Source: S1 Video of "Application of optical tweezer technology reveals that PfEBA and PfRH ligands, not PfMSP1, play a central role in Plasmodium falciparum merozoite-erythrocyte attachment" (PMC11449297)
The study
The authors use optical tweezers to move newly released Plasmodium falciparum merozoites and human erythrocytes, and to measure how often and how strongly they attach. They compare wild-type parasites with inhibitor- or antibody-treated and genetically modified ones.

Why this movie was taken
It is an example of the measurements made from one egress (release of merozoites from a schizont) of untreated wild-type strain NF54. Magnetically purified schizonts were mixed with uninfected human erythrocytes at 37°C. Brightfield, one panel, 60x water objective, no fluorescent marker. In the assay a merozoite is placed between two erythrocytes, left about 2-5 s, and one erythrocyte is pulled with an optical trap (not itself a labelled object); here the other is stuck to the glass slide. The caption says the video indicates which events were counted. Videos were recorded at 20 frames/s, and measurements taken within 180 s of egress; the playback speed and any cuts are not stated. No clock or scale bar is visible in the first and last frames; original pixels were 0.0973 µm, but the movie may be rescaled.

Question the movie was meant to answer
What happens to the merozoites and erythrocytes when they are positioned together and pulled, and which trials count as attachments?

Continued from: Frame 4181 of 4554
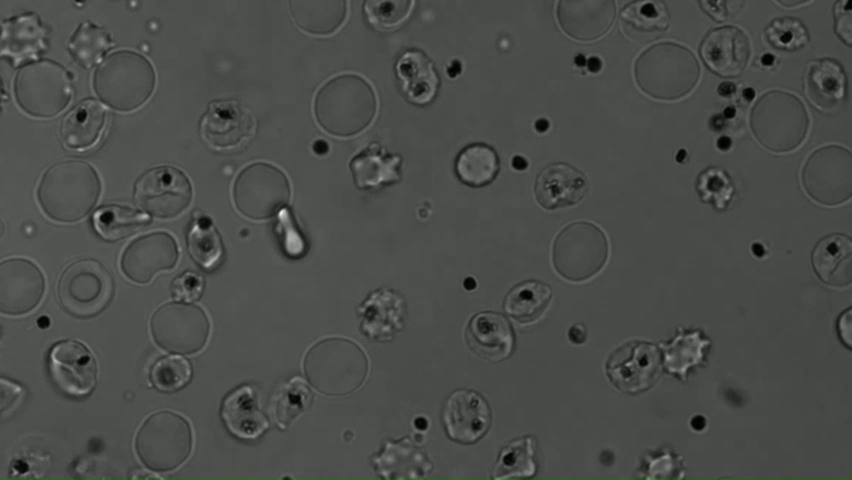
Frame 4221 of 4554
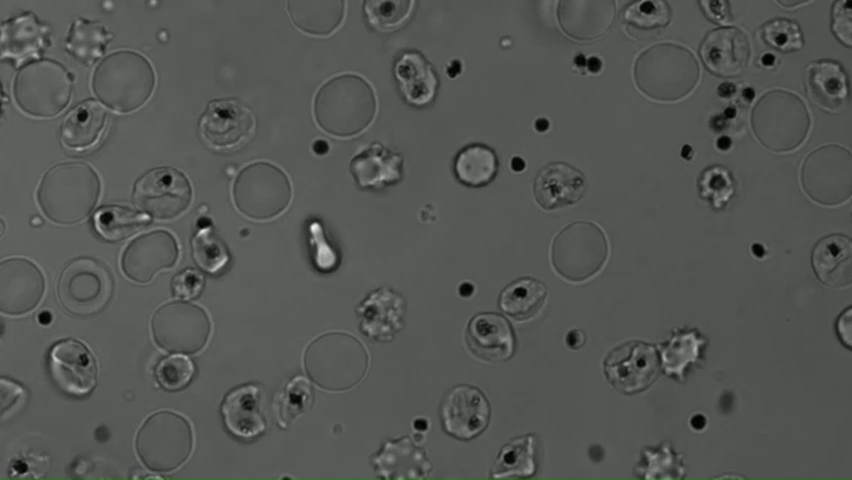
The second erythrocyte has separated from its flat partner, ending this unscored trial. The gap opened early and widened to more than half a cell diameter, with no tether and the partner still round. The trapped cell kept its resting length throughout, so nothing visibly resisted the pull.

The trapped cell kept its club shape while free, so the earlier idea of a disc twisted about its contact is probably wrong. Fluid drag doesn't explain it either: the narrow end stayed toward the partner both as the cell moved away and as it was brought partway back. The small particle travelled with it, lodged at a notch in its narrowed flank. That fits a merozoite gripping this cell and denting its membrane, as EBA/Rh binding does in other work, though a disc tilted or bent in the trap could look similar.

Another bright particle, plausibly a merozoite, jiggles at the partner's far rim without clear binding. The echinocyte is unchanged.

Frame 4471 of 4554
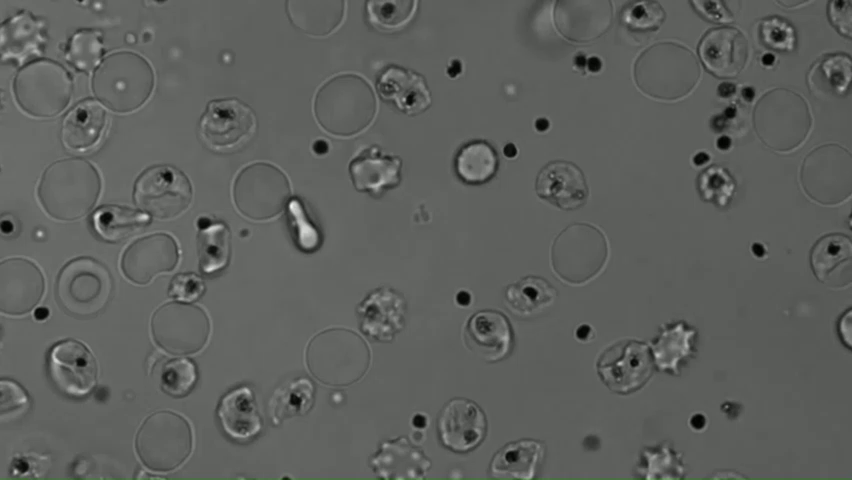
The second erythrocyte has been returned to the same flat partner for another trial, and the pull is now starting. The trapped cell was brought onto the partner's rim ("Position"), then held nearly still with the small bright particle, probably a merozoite, between its flank and that rim. Such a pause gives surface ligands time to bind. The cell has since swung outward, its narrow tip still at the rim, but it is hardly longer, the partner stays round and no label scores an attachment. A bond may be resisting, but its strength remains untested.

The club shape relaxed to a dumbbell during the hold and returned with the outward swing, although the particle was present throughout. Reversible tilt or bending in the trap therefore explains it better than the lasting merozoite dent I suggested earlier.

The other particle is no longer at the partner's far rim, so it probably hadn't bound firmly. The echinocyte is still crenated.

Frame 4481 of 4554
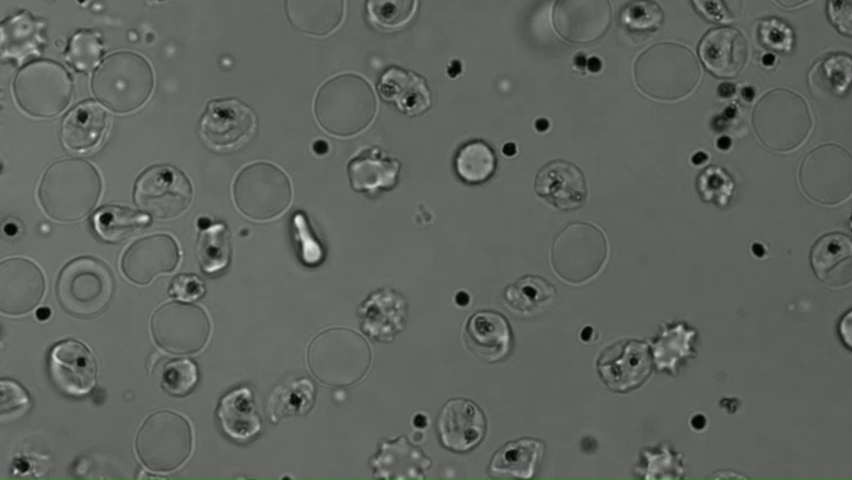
The second erythrocyte has come away from its flat partner, so this pull ended with the contact giving way under little visible load. A narrow gap opened first between its tip and the partner's rim, then widened as the trapped cell moved outward, with no tether. The partner stayed round and in place, unlike the partner in the scored pulls, which was drawn out and dragged.

The trapped cell kept its length and club shape after parting. A membrane stretched by a bond should recoil quickly, so the taper at the rim was not good evidence of resistance, and tilt or bending in the trap remains likelier. The small particle, probably a merozoite, left on the trapped cell's flank. It may grip that cell while failing to hold the partner, giving no durable bridge. No label scores an attachment here, and the echinocyte remains crenated.

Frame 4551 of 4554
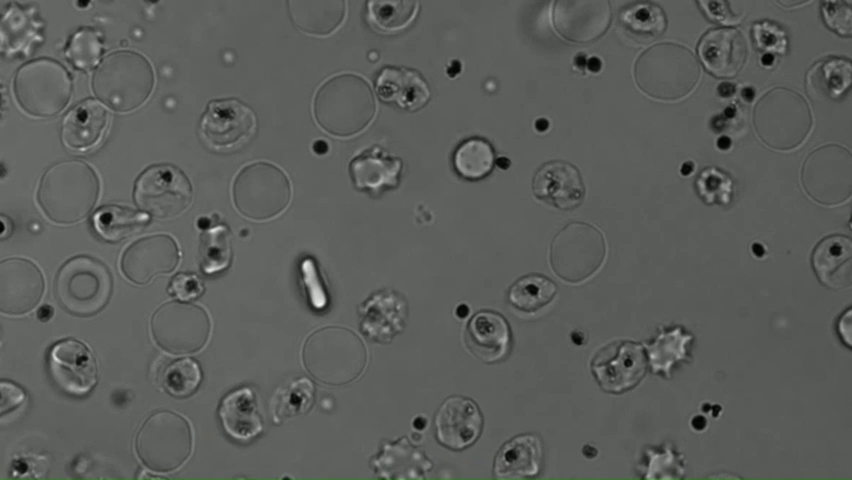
The second erythrocyte is now free of its flat partner and has recovered its elastic shape, so this trial ends without a durable bridge. It moved outward early, leaving a gap of most of a cell diameter with no tether, then stayed edge-on and nearly still, as a trap would hold it. Its club shape evened out into an almost symmetric rod only after that movement stopped and well after the contact broke. That is too gradual for the fast recoil of a stretched membrane, and probably reflects the soft disc re-centring or rotating in the trap. A merozoite-driven deformation subsiding is also possible.

A faint bump persists on its flank, plausibly the merozoite still gripping this cell alone, but it is harder to resolve, and no entry is visible. The partner remains round and in place, and no label scores an attachment. The first erythrocyte is still crenated, its points slightly sharper, possibly through focus, so it shows no recovery by the movie's end.

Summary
A schizont releases merozoites that must quickly grip and enter a fresh erythrocyte. In other work, surface proteins and EBA/Rh ligands make the early grip, and AMA1-RON2 then commits the parasite. The assay tests that early grip by pulling on a merozoite held between two cells.

The schizont ruptured soon after frame 265, and its merozoites were moved to a nearby cell. Four pulls were labelled "Attachment". The first erythrocyte was scored against its stationary partner at 1177-1225 and 1641-1705. The second was scored against one flat cell at 1473-1553 and 3097-3153. In each, a bead-like merozoite sat between the cells before the link broke. The second cell lengthened by nearly a third and then by about 15%, its partner was drawn to a point, and both recoiled.

Other separations, near 850, 1320, 2017, 2425, 2845, 4185 and 4480, carry no label, and those I could inspect closely showed no clear stretch. The first erythrocyte became an echinocyte by 2411 and hadn't recovered by 4551. I saw no entry. Playback speed is unknown, so frames can't be converted to seconds.

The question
The movie largely answers it. An attachment is a pull in which a merozoite visibly links two erythrocytes as they are drawn apart, often deforming one or both, until the link breaks. Contact, overlap, tilt or a tapered outline doesn't count. The movie shows thirteen "Position" labels and four "Attachment" labels, but some positions may be rearrangements, so 4/13 isn't a true frequency.

The bonds are reversible, and their strength varies, since the same pair stretched far more at 1521 than at 3129. Force isn't calibrated here. Loose pigment moves continuously throughout, so I found no sign of a long cut despite the flickering background, though very short ones can't be excluded.

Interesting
1. The first erythrocyte crenated after its second scored attachment, with a merozoite-sized bead on its flank. In other work, blocking RH5-basigin prevents echinocytosis, while blocking AMA1-RON2 doesn't, and such uninvaded cells often recover slowly [PMC4344246]. A merozoite may have progressed to rhoptry discharge here without visible entry. My confidence is low to moderate, because several spiky cells were present before egress, including the knobbed, sphered cell later placed beside it. Calcium imaging, anti-RH5 or anti-basigin antibody, and trapped cells without parasites would test this.

2. When links broke, a merozoite stayed with one erythrocyte: the stationary partner at 1193, but the trapped cell at 1529, 1681 and 3137. Its two grips may be unequal, perhaps stronger at the apical end. My confidence is moderate that retention is one-sided and low for the cause. Labelling the apical end and recording which cell keeps the parasite, with and without EBA/Rh ligands, would test it.

3. Scored attachments came mostly early: three followed the first six "Position" labels, one the last seven. Merozoite adhesiveness may decline after egress, or repeated pulling may exhaust it. My confidence is low, with one egress and possible reuse of the same parasites. Testing fresh and aged merozoites once each would separate these.

